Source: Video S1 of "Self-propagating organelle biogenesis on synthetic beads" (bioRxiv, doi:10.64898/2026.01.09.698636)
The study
The authors inject 1 µm synthetic beads into living early Drosophila embryos, where nuclei and centrosomes go through rapid, near-synchronous cycles in a shared cytoplasm. The beads carry nanobodies chosen to capture one tagged centrosome protein at a time, and the authors test what such beads do.

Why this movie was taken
It tests the kinase Plk4, the master regulator of centriole formation. Anti-GFP-nanobody beads were injected into an embryo expressing GFP-Plk4 (green) and Jupiter-mCherry, a microtubule marker (magenta). A magnet pulled the beads to the embryo cortex, where the embryo's own centrosomes also arrive. Single panel, spinning-disk confocal. The view stays centred on one bead, marked with a black asterisk. The clock (min:s) runs from 00:00, about 20-30 min after injection, to 21:00; frames appear to be about 30 s apart (inferred from the frame count). Scale bar 5 µm.

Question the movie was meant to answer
What, if anything, happens to GFP-Plk4 and microtubules at and around the beads over time, compared with the rest of the embryo?

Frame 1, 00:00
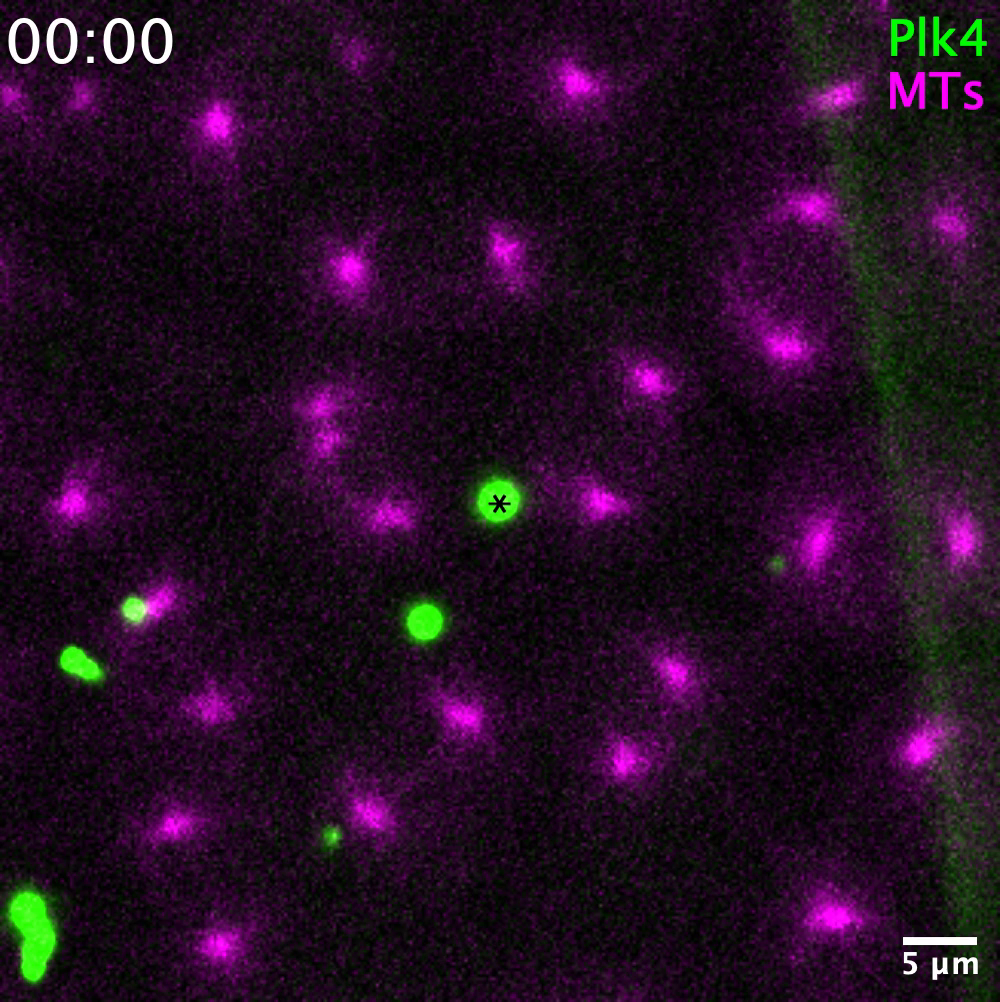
This is a syncytial *Drosophila* embryo, in which nuclei divide in near synchrony in a shared cytoplasm just under the cortex. Each nucleus is served by centrosomes: centrioles surrounded by pericentriolar material that nucleates microtubules. Plk4 normally acts at low abundance, concentrating at one site on each mother centriole to start a single daughter. The beads, which have no centriole, instead gather GFP-Plk4 over an artificial surface. The experiment asks whether concentrated Plk4 alone can recruit enough downstream machinery to organise microtubules.

At this point the beads have already captured abundant GFP-Plk4, both singly and in clumps, whereas the embryo's own centrosomes show almost none at this display setting; the saturated signal makes the beads look larger than 1 µm. The embryo's centrosomes are active, each holding a compact, Jupiter-rich aster. No bipolar spindles are evident, so the embryo is probably in interphase, though nuclei are unlabelled. The marked bead lies between two asters but has none of its own, and the single bead nearest it is also bare. Another bead touches an aster, which could be a neighbouring centrosome's or one the bead organises; a single frame cannot tell. So Plk4 loading clearly precedes any microtubule organisation at the marked bead.

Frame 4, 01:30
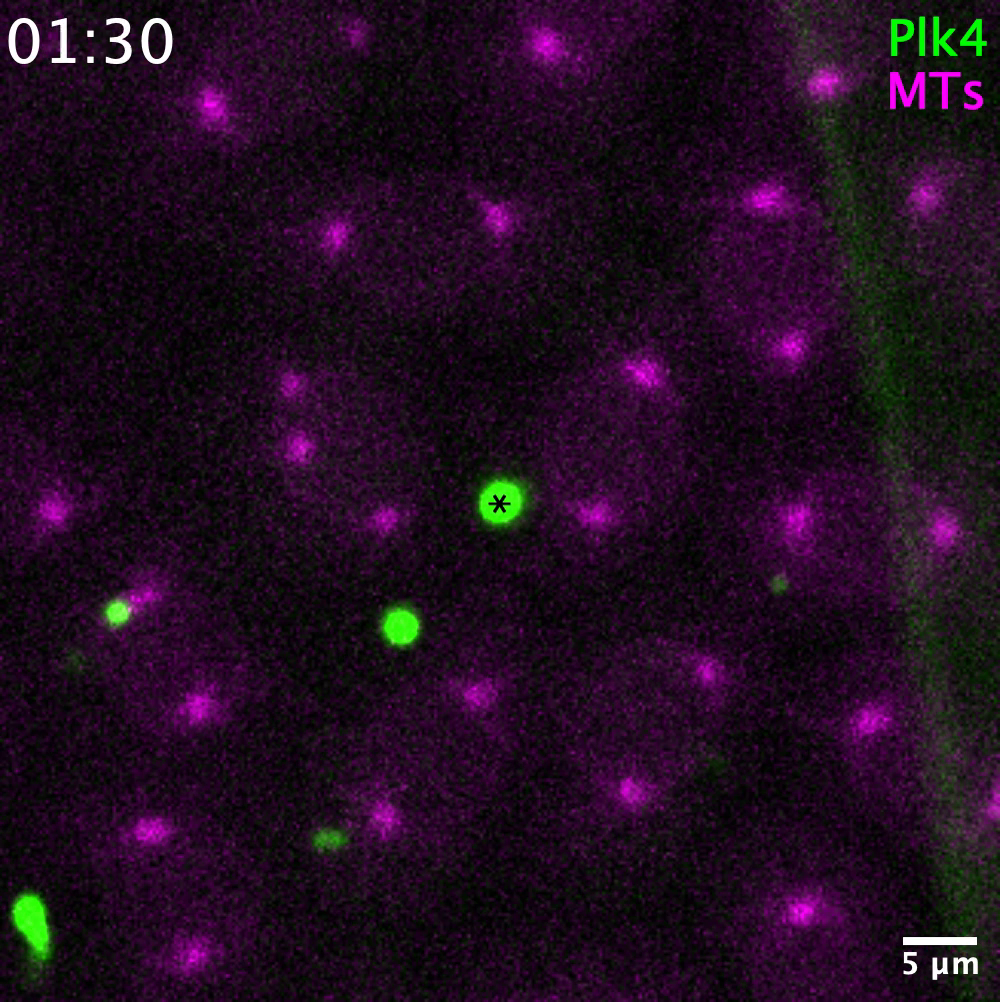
The embryo now appears to be moving from late interphase towards mitosis. Over 90 s its centrosomal asters dim and become more compact, so the faint, rounded Jupiter haze between many aster pairs stands out more. These regions are probably nuclei, but their haze was already about twice the cytoplasmic level at 00:30 and has risen by less than a tenth, so it does not yet show that the envelopes have become permeable. The dimming probably reflects astral microtubules being remodelled before mitosis; a small focal shift could add to it. No spindles are visible yet. Left of the marked bead, two close asters move apart, from roughly 2.5 to 4 µm, consistent with centrosome separation.

The marked bead and its nearest single bead remain loaded with Plk4 but bare of microtubules. The aster beside the third bead fades with the others and faces another across a hazy nuclear region, favouring an embryonic centrosome over a bead-made aster, though not proving it.

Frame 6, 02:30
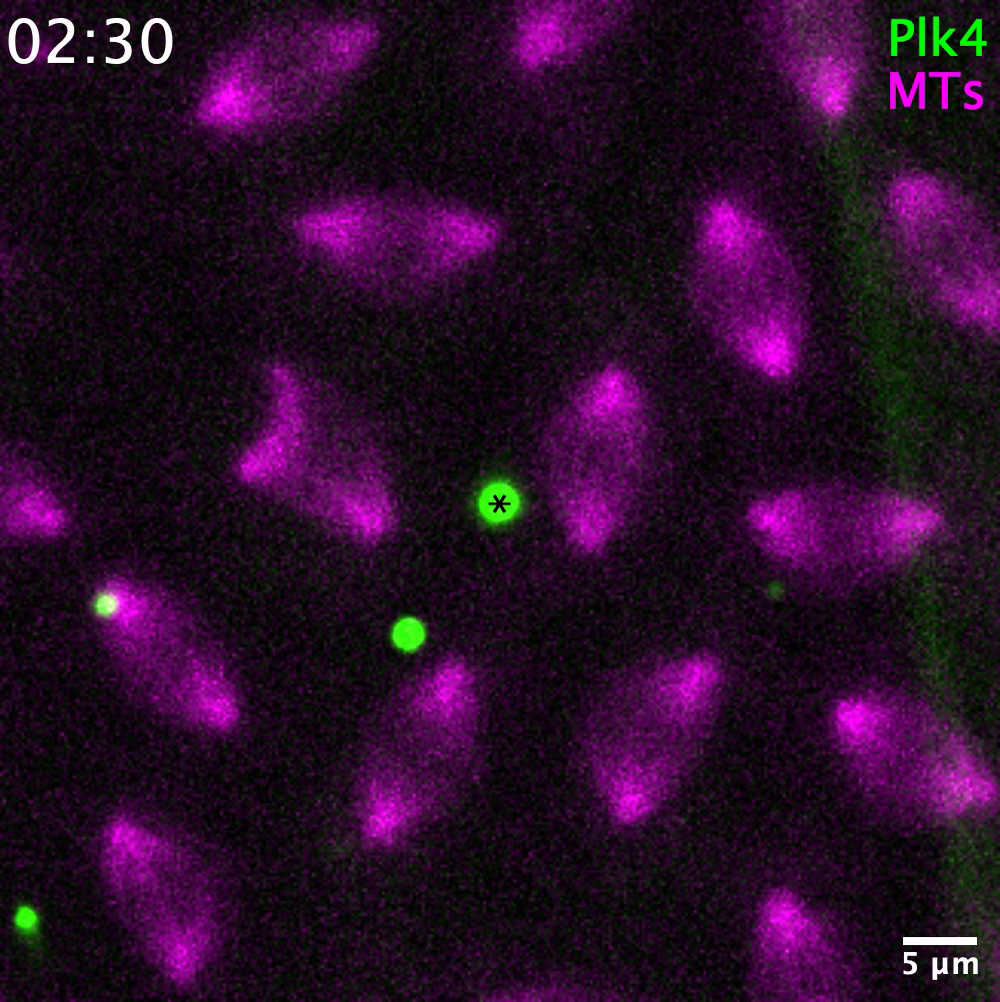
The embryo has entered mitosis, and its nuclei build spindles almost together. The centrosomal asters first brighten at 02:00 while the nuclear Jupiter haze rises by about a fifth, then within 30 s dense Jupiter-rich microtubules fill these regions between paired poles. In fly embryos tubulin and its binding proteins enter the nuclear space as the envelope becomes permeable, so this probably happens around 02:00. Rising Cdk1 activity and growing pericentriolar material probably drive the change; chromatin and augmin also help build spindles in fly embryos.

One nucleus beside the marked bead forms an apparently three-poled spindle. Its two close asters keep separating, to nearly 7 µm, opposite a third, so I would revise "centrosome separation": one is probably an extra centrosome or a prematurely split one. Neither carries visible bead signal.

The marked bead and its nearest single neighbour stay Plk4-loaded but bare, so this mitotic cytoplasm has not yet triggered detectable microtubule organisation there. The third bead sits at the outer edge of one pole of an ordinary bipolar spindle, further favouring attachment to an embryonic centrosome.

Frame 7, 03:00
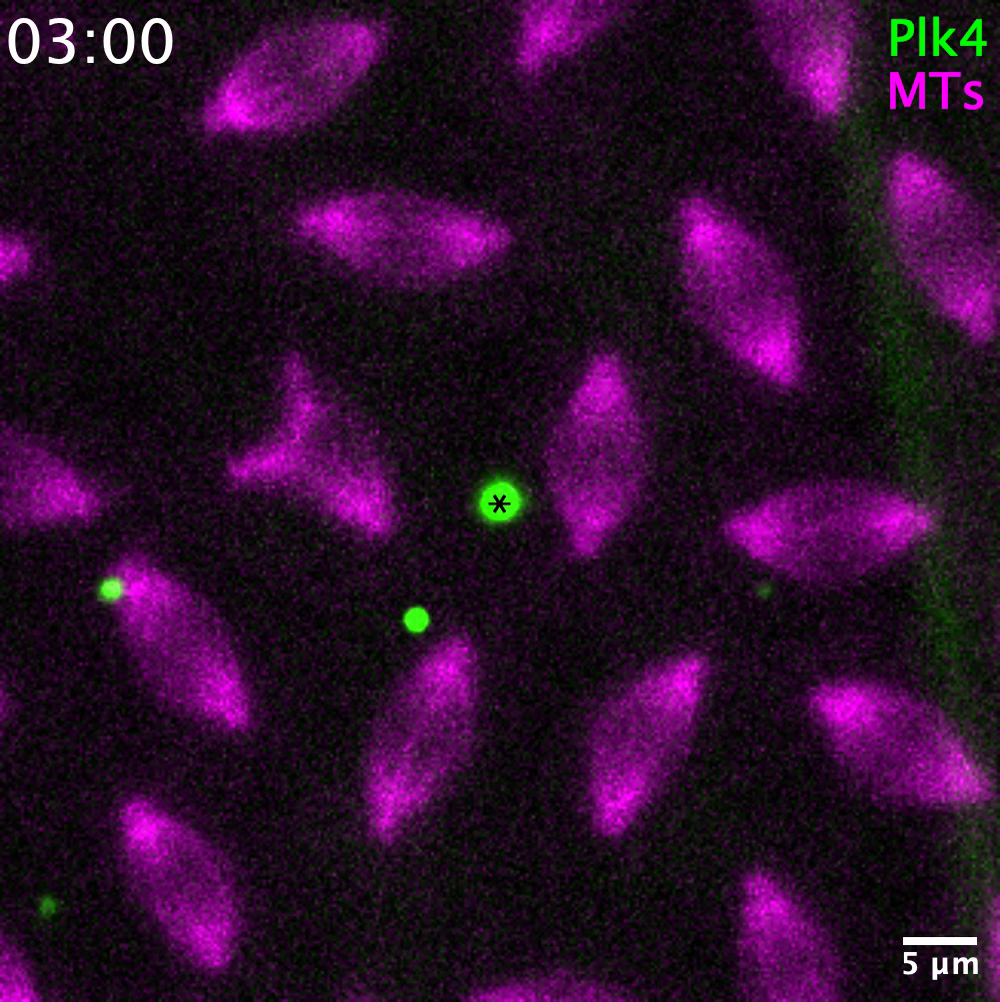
The spindles are consolidating, probably from prometaphase towards metaphase. In 30 s their Jupiter signal extends from the poles into fuller, tapered spindles, and several lengthen slightly; the one beside the marked bead grows from about 12 to 13 µm. Microtubules are probably being captured by kinetochores, bundled and amplified within the spindle, while motors focus the poles and push them apart. Chromosomes are unlabelled, so alignment cannot be judged.

The abnormal nucleus does not resolve into two poles. Its two close poles spread to about 8.5 µm, and their arms join the shared spindle body in a Y, supporting the three-pole reading.

The marked bead and its nearest neighbour still hold Plk4 but no detectable microtubules, even as robust spindles assemble within micrometres of them. The third bead shifts along with its spindle pole, consistent with physical attachment. The lower-left bead's sharp dimming is more likely a focal change than loss of Plk4.

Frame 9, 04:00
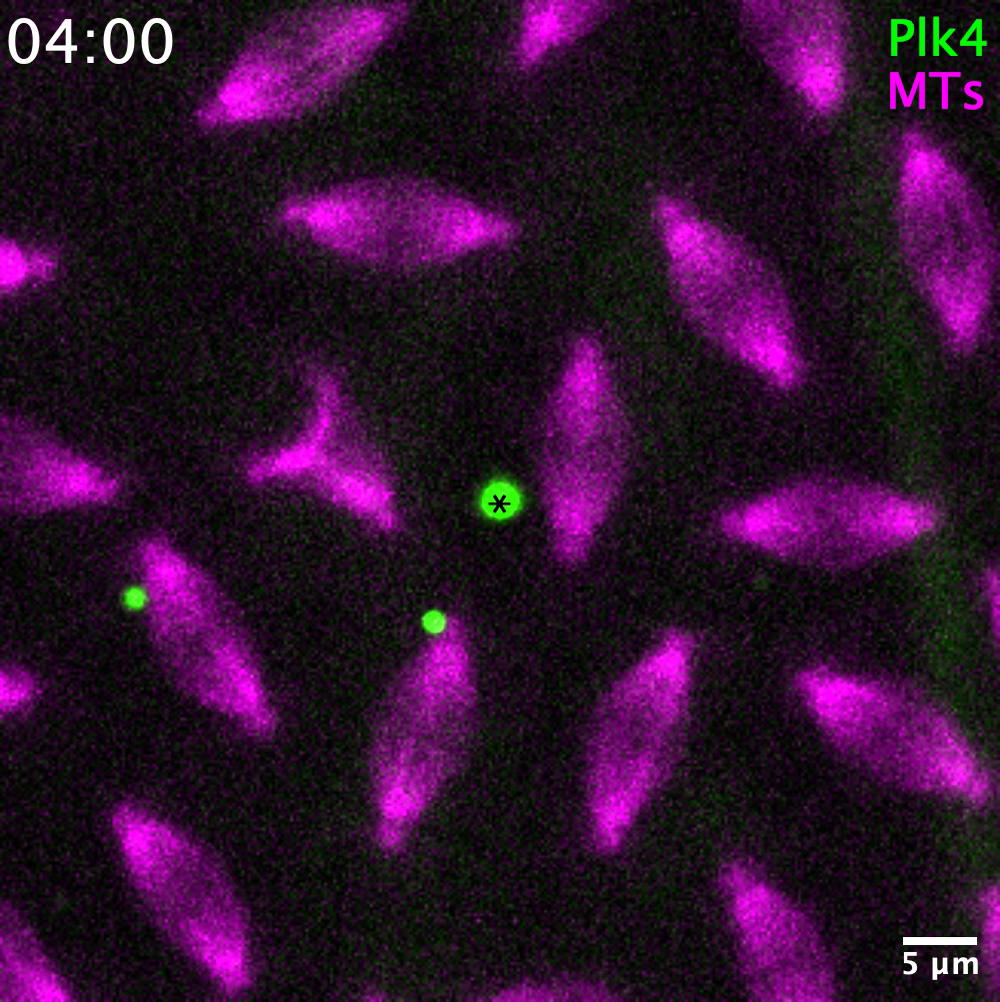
The spindles are maturing, probably through metaphase and perhaps close to anaphase onset, which unlabelled chromosomes leave uncertain. Over this minute many become longer and slimmer; the one beside the marked bead grows from about 14 to 15.5 µm. Sliding motors and microtubule bundling probably push the poles outward and draw the body in. The three-poled spindle narrows into a sharper Y, but its two close poles stay about 8.5 µm apart, so it has not become bipolar.

The marked bead remains Plk4-loaded without detectable microtubules. Its nearest neighbour also shows no separate aster, but it and a spindle pole come together, closing a gap of 2-3 µm to near contact. Microtubules there can be explained by the spindle.

The third bead moves with the spindle body while the nearby pole extends past it, leaving it along the flank. I would therefore withdraw firm attachment to the centrosome; looser tethering or drift with the surrounding cytoplasm remains possible.

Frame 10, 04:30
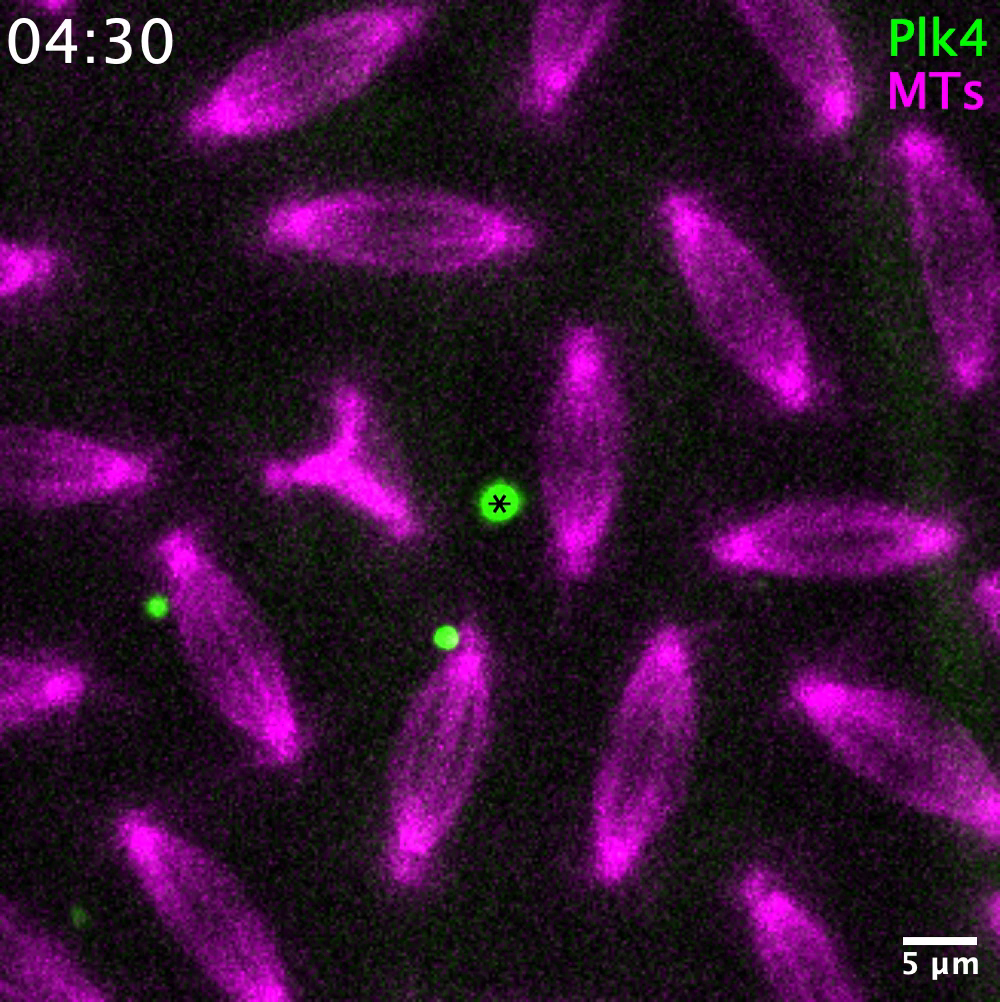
The embryo has probably entered anaphase, with its spindles elongating almost together. Several gain about 2 µm in 30 s (the one beside the marked bead goes from about 15.5 to 17 µm), roughly twice the previous pace or more. Their poles become more distinct, while many spindle bodies narrow and show discrete fibres around a dimmer interior. This fits anaphase B, in which, in fly embryos, falling cyclin B slows microtubule loss at the poles so that motor sliding drives the poles apart. Separating chromosomes are unlabelled and not seen directly.

The three-poled spindle does not elongate. Its arms become denser and its two close poles draw from about 8.5 to 7.5 µm apart, probably because a Y cannot slide along one axis, although tilting could contribute.

The marked bead keeps its Plk4 but remains bare. Its neighbour stays beside a spindle pole without a distinct aster. The third bead falls further behind its elongating pole, weakening the case for centrosome attachment.

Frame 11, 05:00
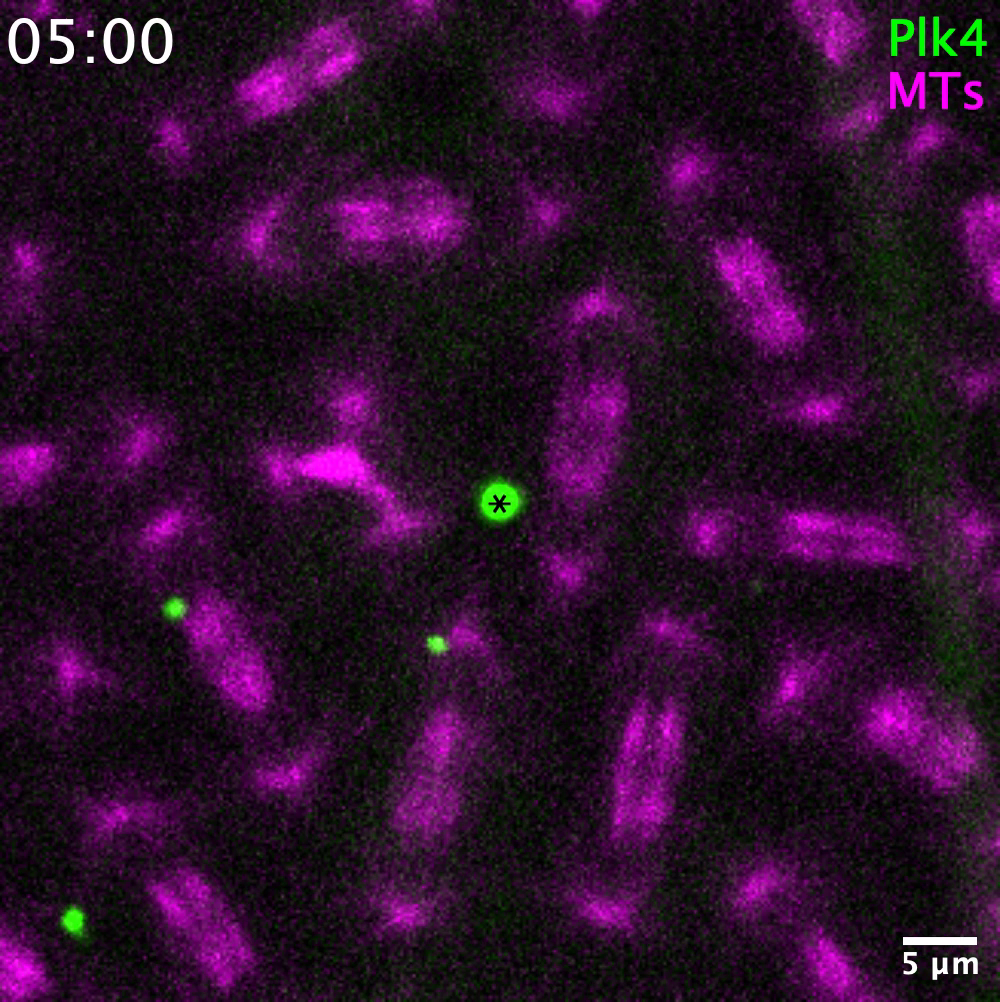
The embryo is now in late anaphase or early telophase, which supports the earlier reading of anaphase onset. Poles move a further 2-4 µm apart in 30 s (the spindle beside the marked bead reaches about 18 µm). Each continuous spindle becomes a central block of bundled microtubules, separated from two faint asters by Jupiter-poor gaps where the unlabelled daughter chromosomes probably lie. As Cdk1 activity falls, kinetochore fibres and astral microtubules probably disassemble while crosslinkers stabilise the antiparallel central spindle.

The three-poled spindle changes with its neighbours, so its defect causes no obvious delay. Its upper pole looks nearly detached, and the densest bundles lie along the other two arms, suggesting unequal chromosome partition.

The marked bead remains Plk4-loaded and bare through this transition. The neighbouring bead sits about 2 µm from a pole's aster, which is not centred on it. The third bead lies beside a central spindle, its former pole over 5 µm away. The lower-left bead brightens again, supporting a focal explanation for its dimming.

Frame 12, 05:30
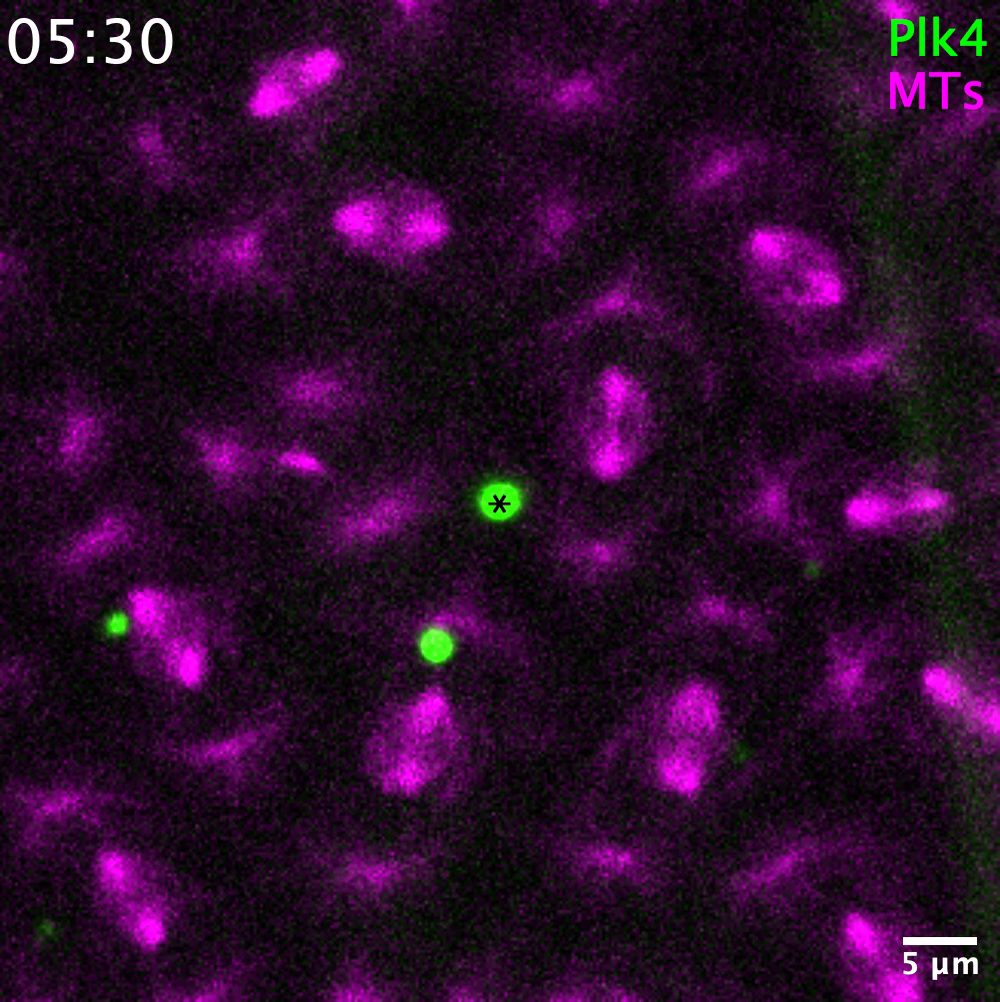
The embryo has moved into telophase, and its spindles stop elongating and begin to come apart. Pole spacing eases back by about 1 µm (from roughly 18 to 17 µm beside the marked bead). Central spindles shorten from about 9-10 to 7.5-8 µm and concentrate Jupiter at both ends, many inside an oval haze. Minus ends are probably disassembling, while the haze may mark the midzone compartment left between daughter nuclei in the semi-closed mitosis of flies. Many asters broaden across the spindle axis, probably capping unlabelled, reforming nuclei.

The Y-shaped body largely collapses to one short dense bundle among three separate asters, consistent with a failed central spindle.

Nuclear units spread to either side of the marked bead, suggesting cortical flow. The third bead moves about 4 µm with its adjacent central spindle, favouring shared drift or tethering.

The marked bead stays Plk4-loaded and bare. Its neighbour looks larger and brighter while the lower-left bead fades, which focus probably explains; neither organises a distinct aster.

